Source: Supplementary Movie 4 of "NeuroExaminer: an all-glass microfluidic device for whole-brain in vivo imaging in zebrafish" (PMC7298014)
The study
The authors build an all-glass microfluidic chip that holds a live zebrafish larva upright without agarose, and test its imaging properties under a light-sheet microscope. The chip has two versions: closed (glass above the head) and open (a recess above the head).

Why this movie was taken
It is part of the imaging test of the open version. One 6-day-old Tg(elavl3:H2B-GCaMP6s) larva in the crystal background (alb; nacre; roy) was briefly anaesthetised with mivacurium chloride and placed in the chip; no chemical stimulus is described for this recording. Neurons carry the calcium sensor GCaMP6s in their nuclei (shown in grey, brighter when calcium rises). The 21 panels, in three rows of seven, show the same brain at the same time at different depths, 10 µm apart, from 0 µm (dorsal) at top left to 200 µm (ventral) at bottom right. Each plane was recorded over about 735 × 735 µm; no scale bar is shown. 175 frames, one volume every 3.48 s, about 10 min; clock in min:s.ms.

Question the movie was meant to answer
How does the neuronal calcium signal look over time at each depth of the brain, and how well is it resolved at each depth?

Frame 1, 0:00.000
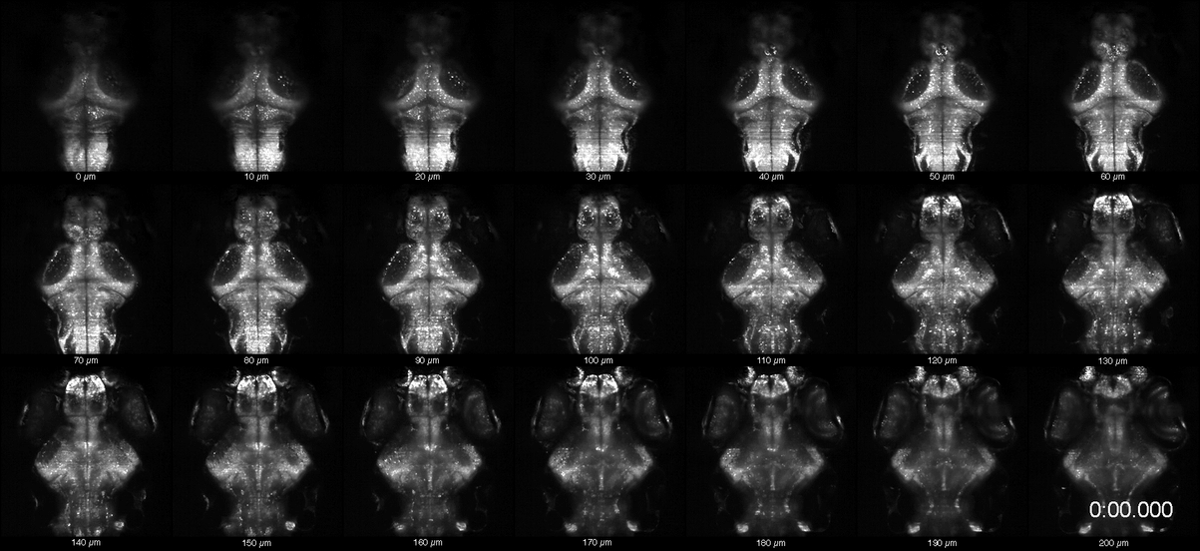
The system is the brain of a living six-day-old zebrafish larva, seen at 21 depths. The elavl3 promoter drives GCaMP6s in most neurons, and the H2B tag holds the sensor in the nucleus. Firing opens calcium channels, calcium reaches the nucleus, and the nucleus brightens. Nuclear GCaMP6s is known to decay over seconds, so sampling every 3.48 s should catch bouts of activity but not single spikes. Mivacurium is known to block neuromuscular transmission, so central circuits should keep firing. With no described stimulus, the recording tests how well ongoing activity can be followed at each depth.

Cell bodies pack the hindbrain and the tectal cell layer, while the tectal neuropil, mostly axons and dendrites, stays dark with only scattered nuclei. By 90–100 µm the paired telencephalic lobes contain distinct bright nuclei. Deeper still, the front of the forebrain, probably the olfactory bulbs, is very bright, flanked by probable olfactory epithelium and the retinas. Grainy nuclei remain visible laterally at 170 µm, but the deepest planes look hazier, probably because tissue scatters light.

This is only a baseline: a bright nucleus may be active or simply express more sensor, and only changes over time can separate the two.

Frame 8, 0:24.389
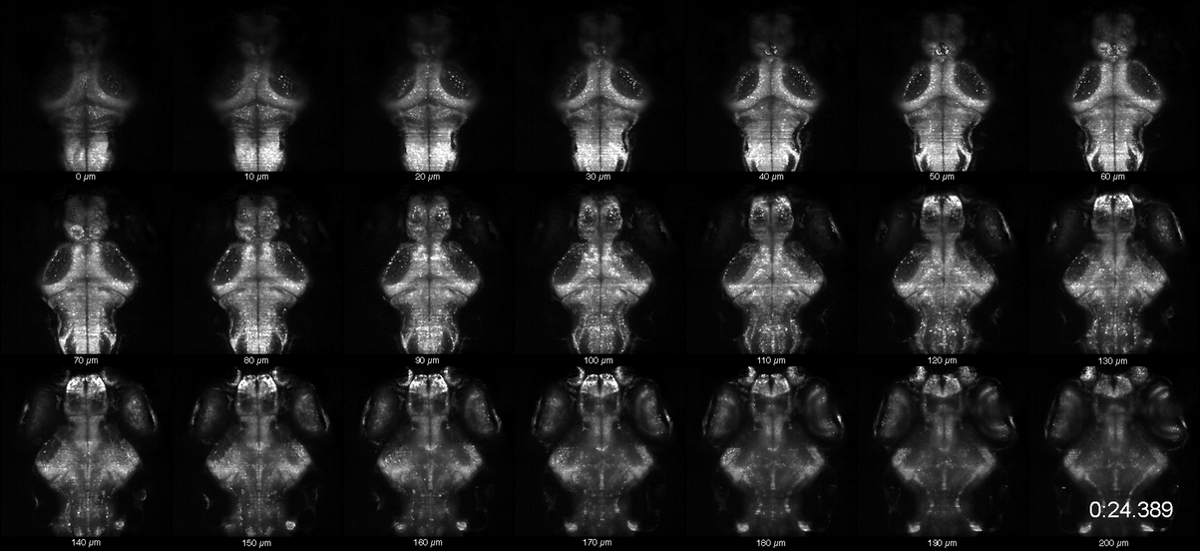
The visual system is probably responding to the light sheet switching on, and its calcium then starts to settle. Within one volume, 3.5 s, nuclei brighten in both retinas by about 15-18%, and in the lateral tectum and the front of the midbrain behind the habenulae by about 10-14%; many telencephalic nuclei brighten too. The hindbrain does not join in, so a brighter laser cannot explain the change. The blue beam can excite photoreceptors, and retinal ganglion cells would pass the signal to tectum and pretectum. Other light-sheet studies switch the beam off over the eyes for this reason (PMC4841782).

The two levels then part. The retinas reach a plateau some 20-30% above their first level by about 0:10 and hold it, as expected under continued light. The front midbrain falls back to its starting level by about 0:14 and below it by 0:24, and the lateral tectum follows more slowly, so central neurons probably adapt or are inhibited while the retina stays driven.

Midline nuclei of the cerebellar region at 0-10 µm and hindbrain nuclei dim gradually by several percent, through falling calcium, some bleaching or both. The brain barely moves in depth. The cause remains a guess, because there is no period without the beam.

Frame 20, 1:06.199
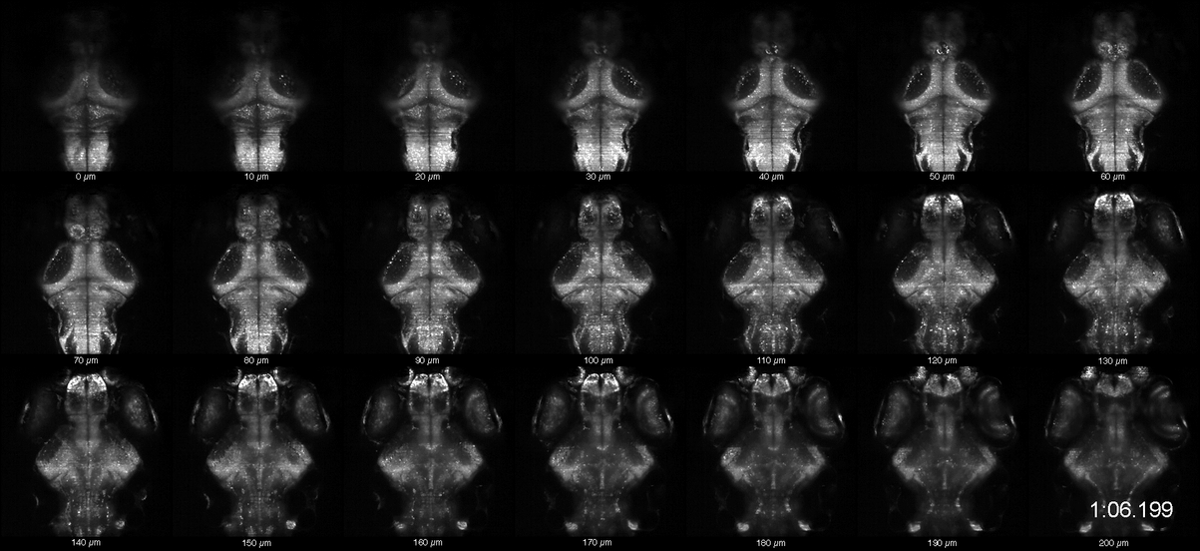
Hindbrain and midbrain neurons fire in two brief coordinated bouts while the overall calcium level keeps falling. The bouts peak at about 0:35 and 0:56. Each lifts the caudal hindbrain by only about 5-6% and the anterior hindbrain by about 3%, with nuclei along the hindbrain midline and in clusters beside the midline between the tectal lobes at 100-120 µm brightening together. The signal rises within one or two volumes and is mostly lost about 10 s later, which fits a short burst followed by slow nuclear decay.

In the first bout one side of the hindbrain gains about twice as much as the other. This could be a turning command, but no movement of the tail is visible to test it. In fictively swimming larvae, midbrain and caudal hindbrain signals follow swim strength (PMC4841782), so a motor or arousal network is a reasonable guess.

Beneath the bouts, the midbrain loses about 10% and the hindbrain about 6%. The clusters between the tectal lobes, probably pretectal or thalamic cells, fade step by step, as expected if the response to the beam is wearing off; bleaching may add to it.

The retinas pass their plateau and dim by about 5-9%, which fits adaptation to steady light or bleaching. The brain moves less than 1 µm in depth, so these changes are not anatomy entering or leaving the planes.

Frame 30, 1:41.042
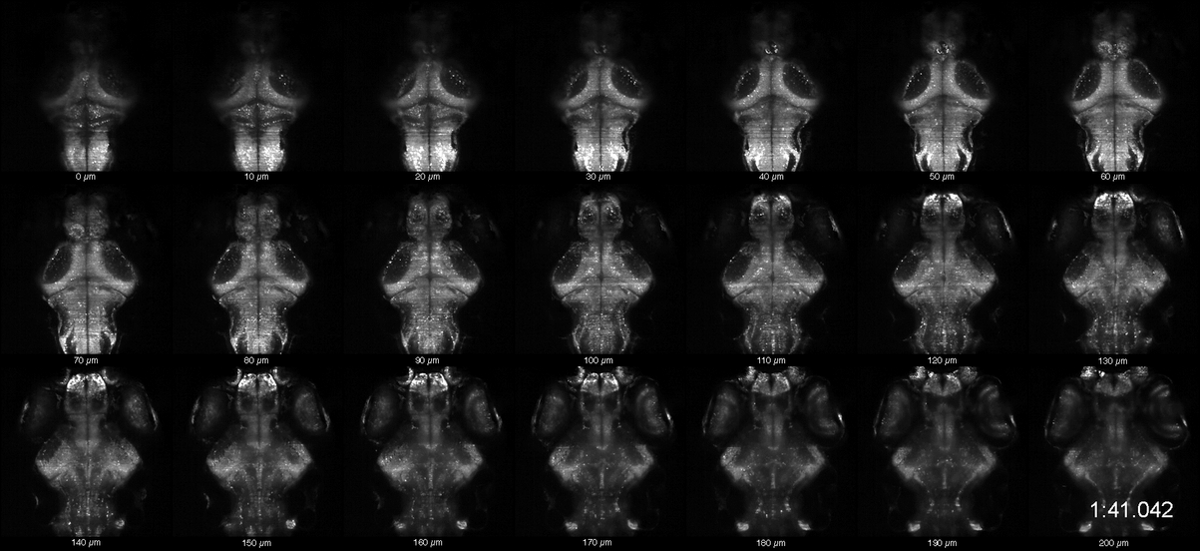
The hindbrain and midbrain fire in another coordinated bout, which builds from about 1:13, peaks at 1:20 and is over by about 1:27. Calcium rises by about 5-7% in the caudal hindbrain, the paired anterior hindbrain groups and the clusters beside the midline between the tectal lobes at 100-130 µm. Many single hindbrain nuclei at 40-70 µm stand out at the same time. The pattern resembles the bouts at 0:35 and 0:56, so one network is probably recruited repeatedly, every 20-25 s.

At 1:24, as the medial cells fade, paired nuclei at the lateral edge of the cerebellar region and the dorsal caudal hindbrain brighten instead. Activity may pass from a medial to a lateral and dorsal group, or these cells may simply respond later.

After the bout the caudal hindbrain at 80-100 µm drops about 10% below its earlier level. This is much faster than the slow loss elsewhere, so falling calcium explains it better than bleaching alone; bouts that keep the average level high may have stopped.

The front of the brain also begins to rise dorsally, by about 4-5 µm, the midbrain by about half of that, and the caudal hindbrain hardly at all. The head is therefore tilting nose-up. This can explain why a bright telencephalic cluster weakens at 70 µm while the same area brightens at 60 µm.

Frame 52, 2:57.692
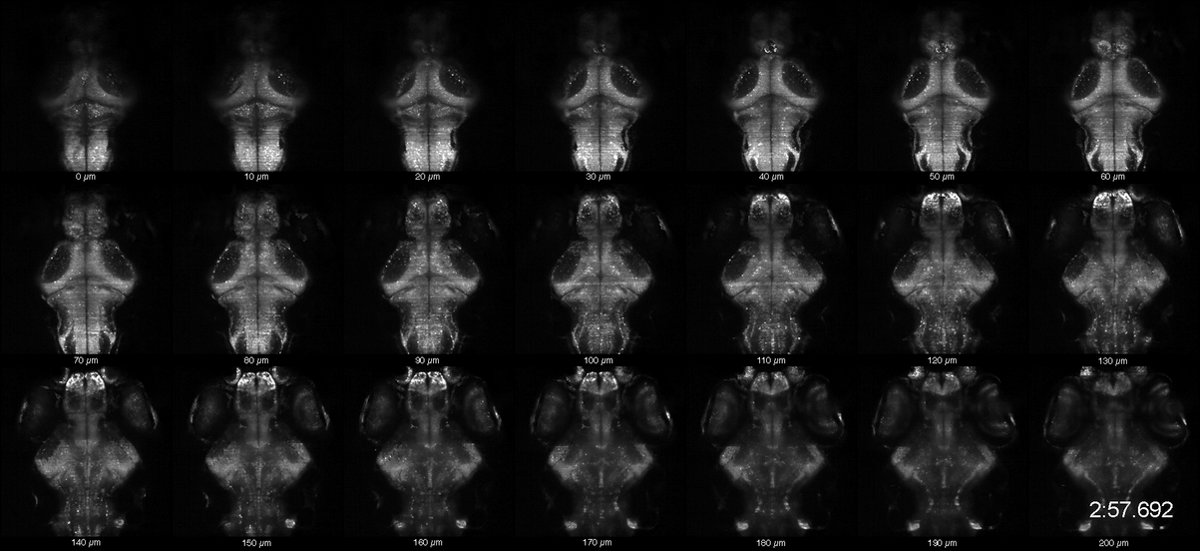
The brain is settling, with no hindbrain bout in this interval and only brief local events further forward. Midbrain and hindbrain signals fall by another 6-7%, more slowly than before. The nose-up movement has almost stopped: the front rises only 1-2 µm more and the caudal hindbrain less than 1 µm, although the whole brain slides forward by about 4 µm. The earlier fade of the caudal hindbrain therefore cannot be explained by tissue leaving the plane, and falling calcium after the last bout remains the better reading.

At about 2:40 nuclei at the front of the midbrain, just behind the habenulae at 30-60 µm, brighten together by about 10% in a single volume. Half of the gain is gone one volume later and all of it by 2:47. A short synchronous burst explains this well; these cells lie in or next to the region that responded when scanning began, so a visual or thalamic input is possible.

Both telencephalic lobes then brighten by about 7% around 2:47 and fall back, probably a separate change in forebrain firing.

The dorsal caudal hindbrain at 0-20 µm dims by about 6%, through falling calcium, bleaching or both. Nuclei along the tectal neuropil stay bright, consistent with high expression or sustained calcium.

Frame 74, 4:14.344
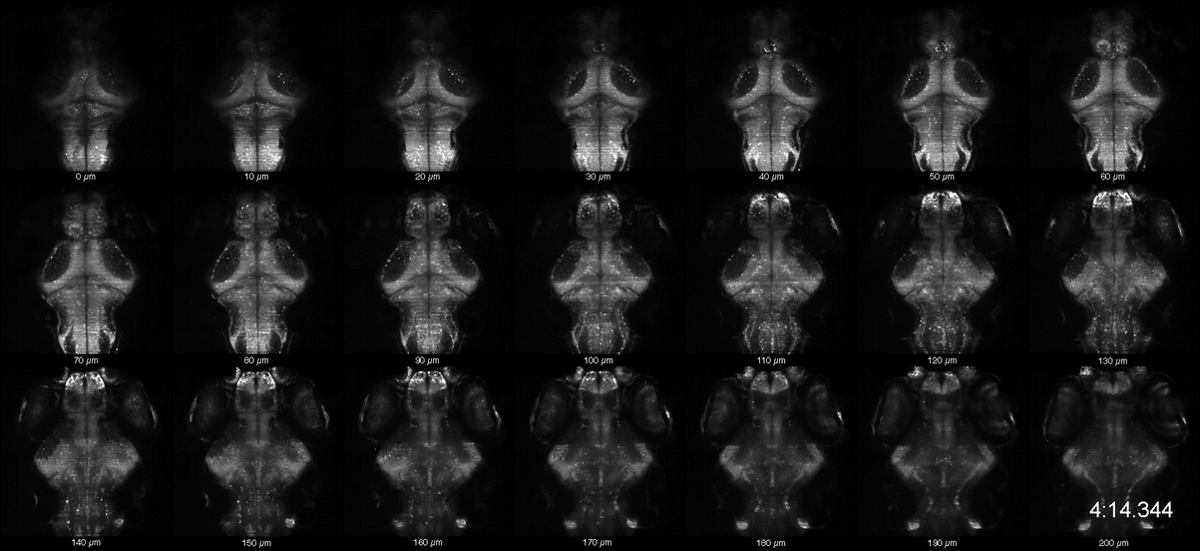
Most of the brain is in a steady state, while the telencephalon fluctuates on its own. The brain stays within about 1 µm of the same depth, front and back, so the earlier tilt has paused. Midbrain and hindbrain signals fall by only about 3%, and no coordinated bout occurs.

Both telencephalic lobes brighten together to about 9% above their mean at 3:12, fall below it by 3:26, and are lowest near 4:11. The front edge at 100 µm follows these swings and does not stay bright. With no depth movement to explain them, and no matching change in the midbrain, the swings probably reflect forebrain firing shared across the midline, as commissural connections or a common input could produce.

The dorsal caudal hindbrain at 0-20 µm loses only about 3%. Bleaching is therefore slow at this stage, and most of the faster loss in the first two minutes was probably calcium settling. The retinas keep dimming slowly, by about 7%, through adaptation or bleaching.

Individual hindbrain nuclei at 90-120 µm vary between volumes against this stable background, so brief, scattered firing is possible.

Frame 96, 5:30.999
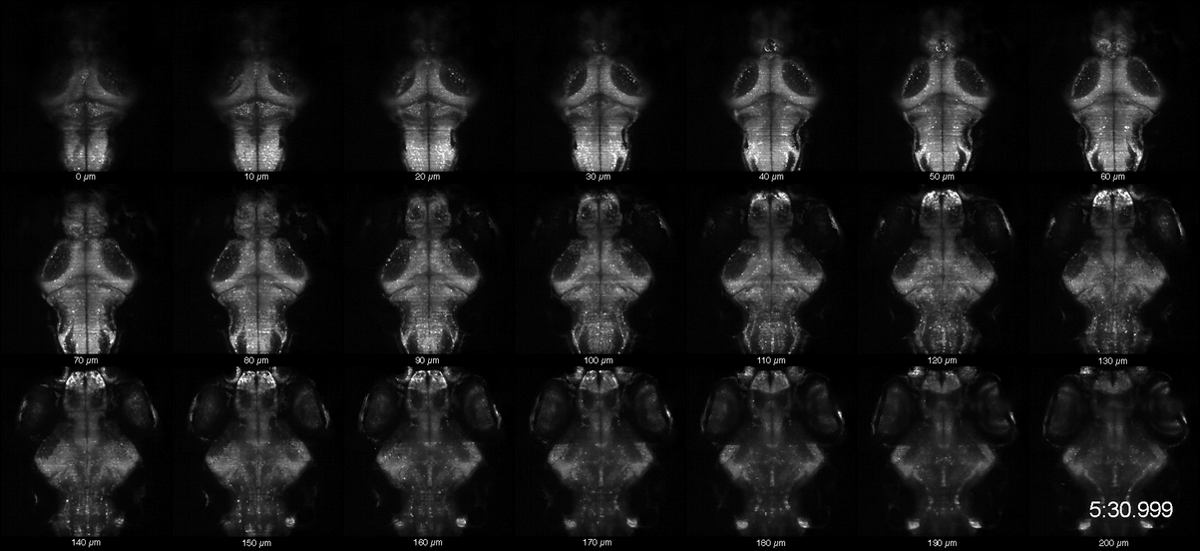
Forebrain activity fluctuates strongly while the rest of the brain stays at its settled calcium level. The telencephalon brightens to about 9-10% above its mean at 4:32 and 4:39, dips by 4:49, recovers by 5:03, and is lowest, about 11% below the mean, at 5:20. The two lobes follow each other almost exactly. The largest changes are in paired nuclear clusters at the dorsal front of both lobes, at several depths, while the midbrain and eyes do not follow. The front of the brain stays within about 1 µm of the same depth, so movement is a poor explanation and synchronised firing of pallial neurons is likely. Some telencephalic nuclei rise while their neighbours fall, which also fits activity better than a change in lighting.

A bright nucleus on the lateral border of a tectal neuropil at 90 µm varies little here. Its steady level fits high sensor expression or sustained calcium, and gives no sign of separate bursts.

The caudal hindbrain core barely changes. The dorsal caudal hindbrain and the retinas lose only about 4-6%, so any bleaching is slow.

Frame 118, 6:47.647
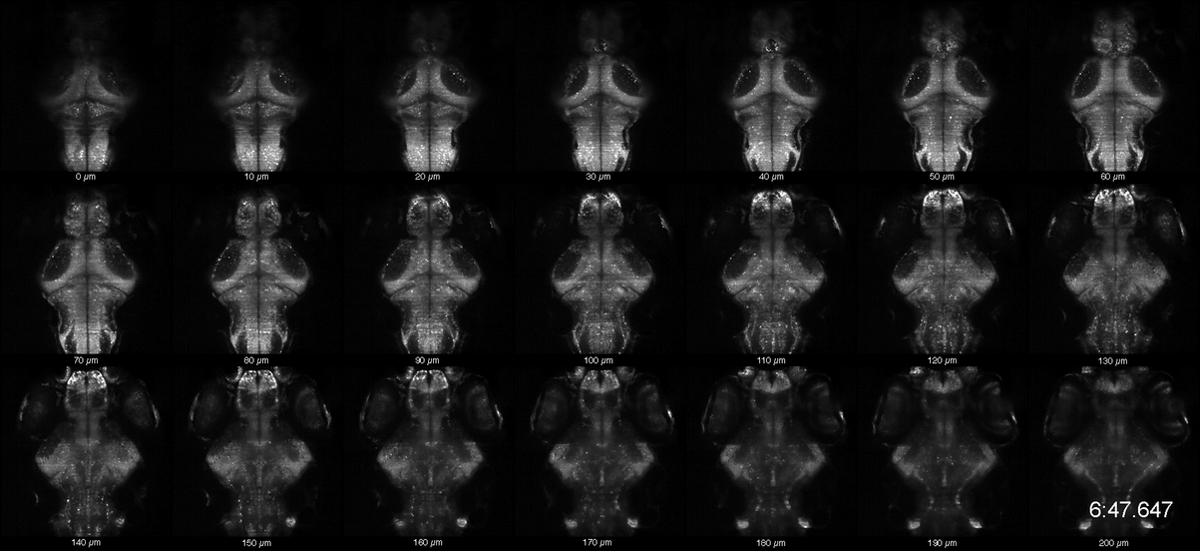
The head has started to tilt nose-up again, so most of the slow forebrain brightening is anatomy moving into the planes. From about 5:45 the front of the brain rises, by some 6-7 µm at 6:47, while the midbrain rises only about 2 µm and the caudal hindbrain less than 1 µm. The bright front edge, likely the olfactory-bulb region, therefore strengthens at 90-100 µm, and telencephalic nuclei become clearer at 50-70 µm, each plane coming to resemble the one below.

The brain also steps sideways by about 6 µm between 6:20 and 6:27, at all depths, and slips back by about 2 µm within the next two volumes. Such an abrupt step is unlike slow settling. A weak body movement as the neuromuscular block wears off could cause it, but flow or slipping in the chip could too.

No coordinated rise in the hindbrain or midbrain accompanies the step, so their calcium remains near its settled level. The telencephalon still shows smaller swings of about 5% in both lobes, which may continue the earlier forebrain fluctuation. The dorsal caudal hindbrain at 0-20 µm holds its brightness, so bleaching is weak by now. Individual nuclei at 90-120 µm still vary, which fits scattered firing.

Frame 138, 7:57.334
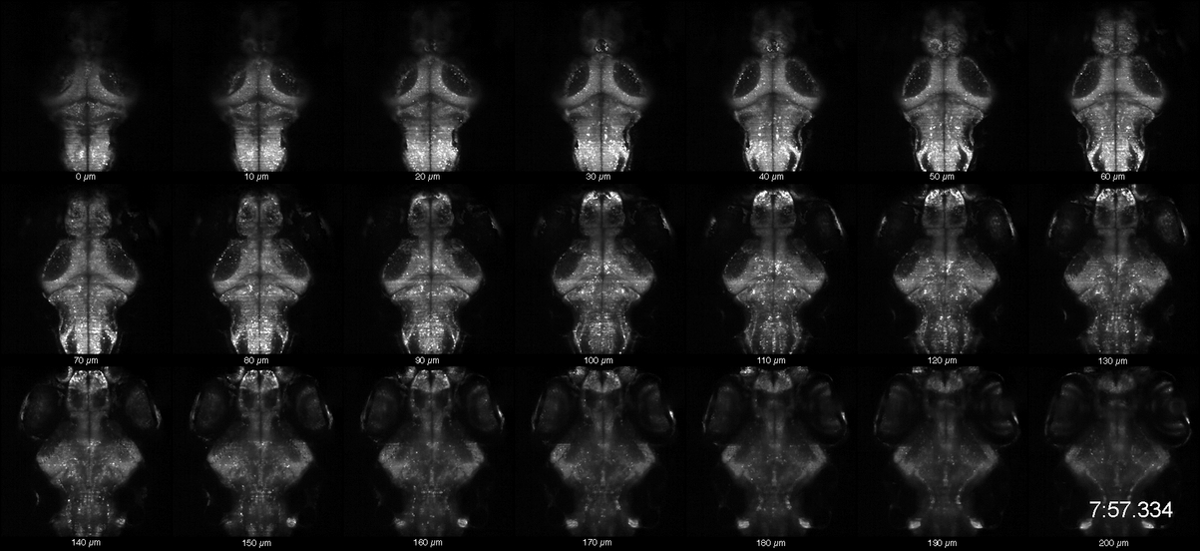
Many midbrain and hindbrain neurons have just become active together, more strongly than in the bouts of the first minute and a half. The hindbrain stays quiet until about 7:50. Between then and 7:57, nuclei brighten sharply beside the midline between the tectal lobes at 90-130 µm, in paired clusters of the anterior hindbrain at about 100-120 µm, and along the hindbrain midline at 30-40 µm. The caudal hindbrain at 70-110 µm brightens most, by about 17%, against 11% in the midbrain. Early in the rise, at 7:54, one side of the hindbrain has gained two to three times as much as the other.

The same groups brightened at 0:35, 0:56 and 1:20, so the network appears to have restarted after more than six quiet minutes. In fictively swimming larvae, midbrain and caudal hindbrain signals follow swim strength (PMC4841782), and medial reticulospinal neurons of the hindbrain are active in forward swimming (PMC10545542). A motor command or arousal is therefore a reasonable guess.

The front of the brain has kept rising slowly, by about 6 µm since 6:47, and the brain slips sideways by 2-3 µm as the bout begins. Neither can light up so many separate nuclei within two volumes, but the slip would fit weak muscle contraction. The renewed brightening also shows that the sensor still responds.

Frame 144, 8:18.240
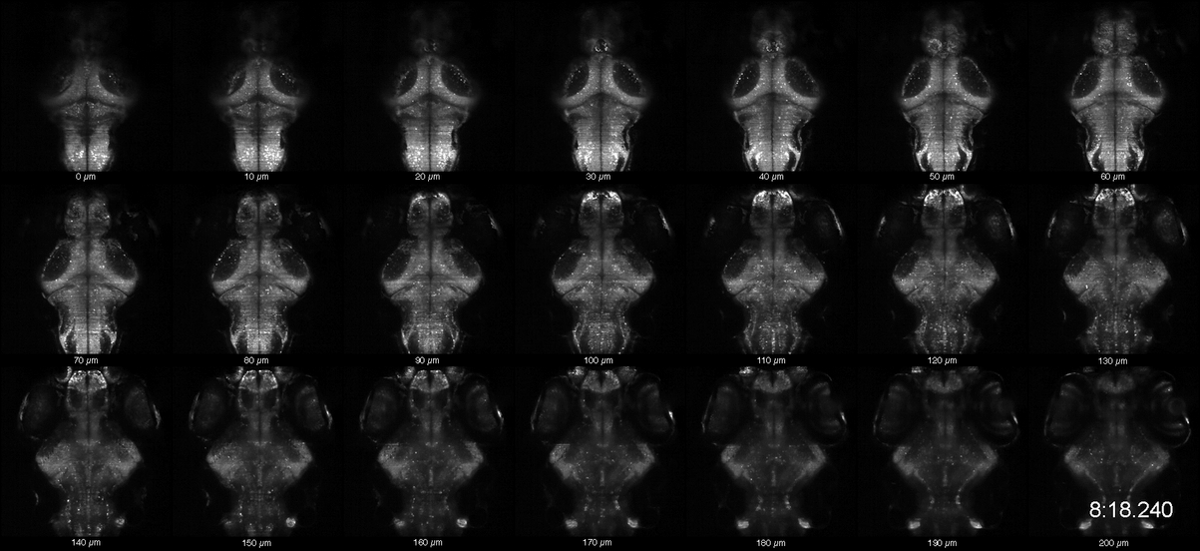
The coordinated bout peaks at about 8:00 and then ends, and calcium drains from the midbrain and hindbrain neurons that fired together. At the peak all three groups, the clusters beside the midline between the tectal lobes, the paired anterior hindbrain groups at 100-120 µm and the caudal hindbrain, stand about 21-22% above their level before the bout. About half of the gain is lost by 8:04, and little remains by 8:14-8:18. The caudal hindbrain falls somewhat faster than the midbrain. Hindbrain nuclei at 40-50 µm follow a similar course, though a few outlast their neighbours.

This fast-then-slow decline fits a brief bout: firing probably stopped around 8:00, pumps cleared the calcium, and the nuclear signal lagged because calcium must leave the nucleus and GCaMP6s releases it slowly. Nuclei that stay bright longer may have fired longer or reached higher calcium.

The brain slips back sideways by 2-3 µm at about 8:07, which fits a small body movement relaxing after the bout, although no tail is in view. Such a slip is too small to explain the loss across so many depths. The return toward the earlier level also argues against bleaching or damage. What triggered the bout remains unknown.

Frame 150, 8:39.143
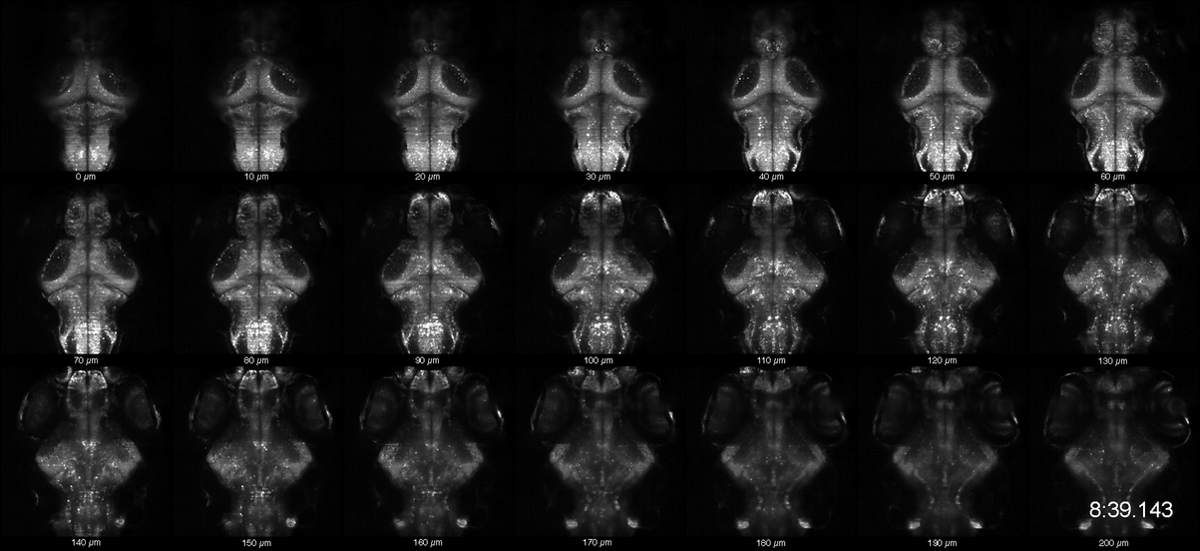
Another coordinated bout is starting, and this time the caudal hindbrain brightens first. Until about 8:32 calcium stays low or still sinks in the previously active groups. By 8:35 the caudal hindbrain at 80-100 µm has gained about 14%, the paired anterior hindbrain groups about 10%, and the midbrain clusters between the tectal lobes only about 5%. By 8:39 the gains are about 32%, 25% and 23%.

These groups also fired in the previous bout, about 40 s earlier, which suggests one shared circuit, probably premotor or arousal-related. That bout began in the same order, though less clearly. The caudal lead may mean that activity spreads forward, or that those cells simply fire harder and become visible sooner; volumes 3.48 s apart cannot settle this.

At 30-60 µm a column of nuclei beside the midline of the anterior hindbrain is somewhat brighter on one side, while the caudal hindbrain gains more on the other. A simple turning command should favour one side throughout, so this uneven pattern does not identify a turn. The brain hardly moves sideways during the rise, and the retinas barely change, so movement is unlikely to produce it.

